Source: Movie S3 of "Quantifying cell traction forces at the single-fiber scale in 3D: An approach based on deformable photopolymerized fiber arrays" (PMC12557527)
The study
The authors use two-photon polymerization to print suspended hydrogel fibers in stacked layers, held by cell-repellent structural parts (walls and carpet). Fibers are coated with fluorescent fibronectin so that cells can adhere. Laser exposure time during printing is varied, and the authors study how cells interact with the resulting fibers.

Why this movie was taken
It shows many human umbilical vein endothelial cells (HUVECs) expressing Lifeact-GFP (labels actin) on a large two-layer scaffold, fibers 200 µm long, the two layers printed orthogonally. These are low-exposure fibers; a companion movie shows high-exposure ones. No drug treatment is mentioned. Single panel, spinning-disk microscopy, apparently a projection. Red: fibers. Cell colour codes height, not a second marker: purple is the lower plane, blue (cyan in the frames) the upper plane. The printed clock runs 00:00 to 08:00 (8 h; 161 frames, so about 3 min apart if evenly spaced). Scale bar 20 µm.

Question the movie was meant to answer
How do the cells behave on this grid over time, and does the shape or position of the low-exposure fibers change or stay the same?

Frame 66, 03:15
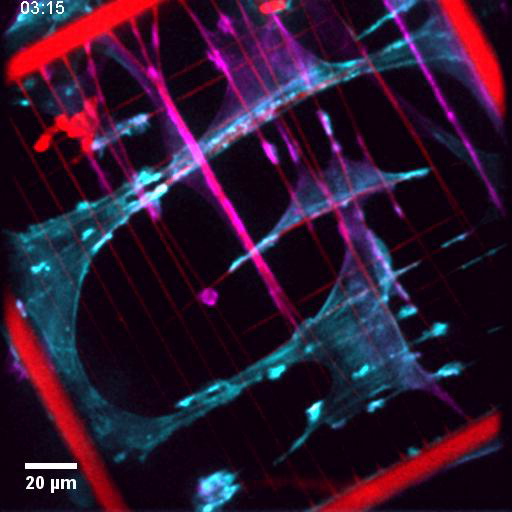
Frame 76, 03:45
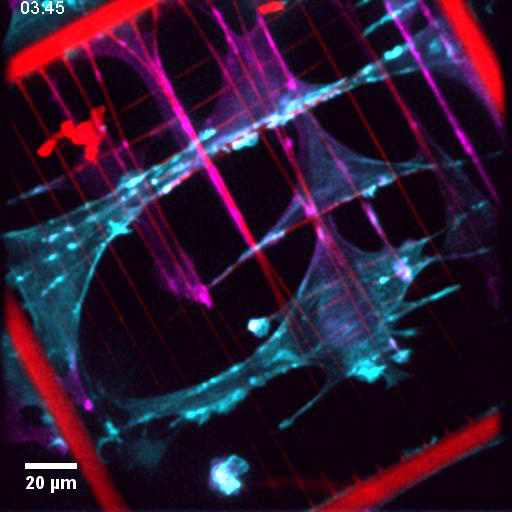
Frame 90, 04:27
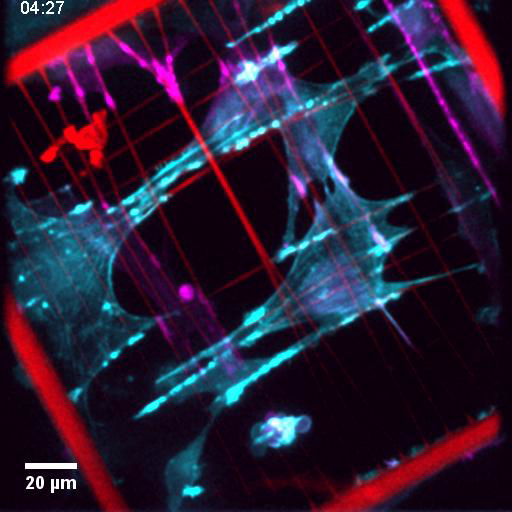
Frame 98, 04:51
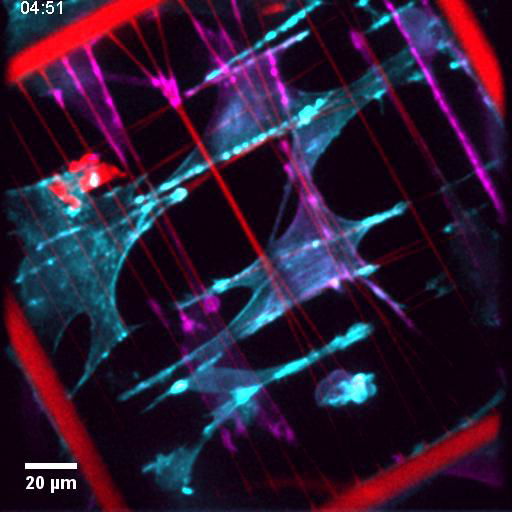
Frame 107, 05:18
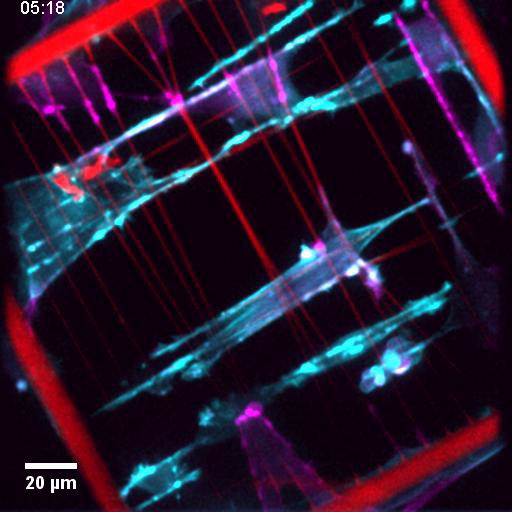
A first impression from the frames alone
A blebbing endothelial cell travels far without spreading, suggesting amoeboid migration. Seen: from about 02:57 to 05:18 the lobed cell moves roughly 80 µm net, mostly along the upper-layer direction, and over about 40 µm of this between 04:33 and 05:00, while staying compact and changing its blebs. Known: endothelial cells usually migrate by adhesive lamellipodia; bleb-driven movement is known in other cells under low adhesion or confinement. Inference: sparse fibers may allow a low-adhesion bleb mode in HUVECs. The notes call it weakly anchored or dying and do not add up the early path. Passive carriage by moving fibers or neighbors remains possible.

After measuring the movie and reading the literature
Rounded, blebbing endothelial cell moves along fiber line
On a soft suspended fiber grid, one spread human endothelial cell collapsed into a bubbling ball and then moved about 60 µm in a mostly straight run without spreading again, while the crossing fibers stayed still and no neighbor was seen towing it; what drove it was not tested.

The first reader saw a lobed, blebbing HUVEC cover about 80 µm. The pixels confirm the travel, but the cause is untested: no viability marker, inhibitor, marked fiber or fast imaging exists for this cell, and the one possible test of bleb direction came out negative.

The cell is one object up to frame 134. It began as a spread cell by the lower wall that pulled itself in between frames 57 and 58. Net travel from frame 60 to 107 is 81 µm, and 40.5 µm from 04:33 to 05:00. For about an hour it jittered in place. It hopped about 19 µm beside a neighbor. Then it ran almost 60 µm along the upper-layer direction, with 17 of 19 steps forward, wandering sideways with an SD of 1.2 µm and a range of 5.4 µm. It stopped near a protrusion that an edge cell had sent along the same line, and backed up.

Was it carried? The crossing fibers stayed still in all well-matched frames; a few frames were uninformative. In frames 85-100 it had a gap of at least 5 µm to other cells, and no strand was seen in the sampled frames. So lower-layer fibers and neighbors do not explain the main run. A passive route remains: upper fibers are no longer visible here by about frame 60, and a slack or broken fiber sliding on its axis could drag the cell unseen. A second collapsed cell shifted about 30 µm the same way, which fits that too.

Was it amoeboid? The shape fits: rounded, no lamellipodium, hours of bleb turnover. But blebs did not favor the front, although 3 minutes per frame is slow for blebs. A blebbing HUVEC in S4 stayed within 6 µm. So a long directed run was found in 1 of 3 tracked blebbing cells. The cell probably ended as a smooth bright ball and may have been failing.

The paper shows this cell in Fig. 1F without comment and uses 'amoeboid' for dendritic cells. Panel times run about 1.45 times longer than the movie clock, so speeds are uncertain. The nearest opened paper has endothelial cells moving in a rounded form under protease inhibitors; mutant KRAS gives blebbing endothelial cells. What is left as new is a single untreated HUVEC doing so on a suspended fiber grid.

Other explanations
1. Carried by lower-layer fibers: against, they stay still beside a 60 µm run. Under 5%.
2. Pushed or towed by a neighbor: may explain the hop (frames 80-84) and the stop (101-103), not frames 85-100 with a 5.5-12.6 µm gap. About 10%.
3. Dragged by a slack or broken upper fiber sliding along its axis: for, upper fibers vanish here by about frame 60, axial sliding is invisible, and a second collapsed cell shifts the same way. Against, the run is stepwise and later reverses. About 25%, not excluded.
4. Adhesive crawling by thin hidden processes, blebs being a by-product: the body stretches along the fiber axis at frames 88 and 131. Not excluded; about 30%, inside the self-propelled 50%.
5. Dying cell that drifts: for, the late smooth saturated ball. Against, hours of bleb turnover and a directed run. About 10%. Flow was not measured; a debris ball in the grid stays put by eye.
6. Mitotic rounding: no division seen, blebbing far too long. Under 2%.
7. Two cells taken for one: rejected up to frame 134.

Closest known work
Nearest opened: PMC5883600 (passages). HMVECs and ECFCs under a protease-inhibitor mix become round, with cortical actin and high RhoA, and invade Matrigel; presented as amoeboid angiogenesis. Same: rounded endothelial motility. Left as new: one untreated HUVEC, filmed as a single blebbing cell moving on a suspended fiber grid.
PMC12784968 (passages): KRAS-G12V brain endothelial spheroids release rounded, rapidly blebbing, amoeboid-like cells. Differs: oncogene, spheroids, non-adherent plates.
PMC9337749 (passages): review; low adhesion is common in amoeboid migration.
Abstract only: PMC4328143 (stable-bleb migration); PMC4773234 (blebs needed in mesenchymal precursor migration); PMC5562711 and PMC7339229 (endothelial blebbing without reported travel); PMC5809563 (glioma migration on suspended fibers).
Among the searches made, none returned a blebbing endothelial cell traveling along a suspended fiber; the search covers only open PMC titles and abstracts.

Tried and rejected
Automatic tracking failed at frame 81, at 102-107 and from 109 on where the cell touched others; points at 81, 82, 102, 104-110 and 114-116 were placed by eye. The guide fiber was sought in red in frames 84-103: only a noise-level bump. Bleb direction test: no relation. The raw fiber-shift sum of -3.9 µm, opposite to the cell's motion, is dominated by a badly matched step at the focus jump (frames 94-95, correlation 0.16), so it is not used as fiber motion. Whether the second collapsed cell respread at 139-141 could not be settled: it overlaps another cell at the frame edge.

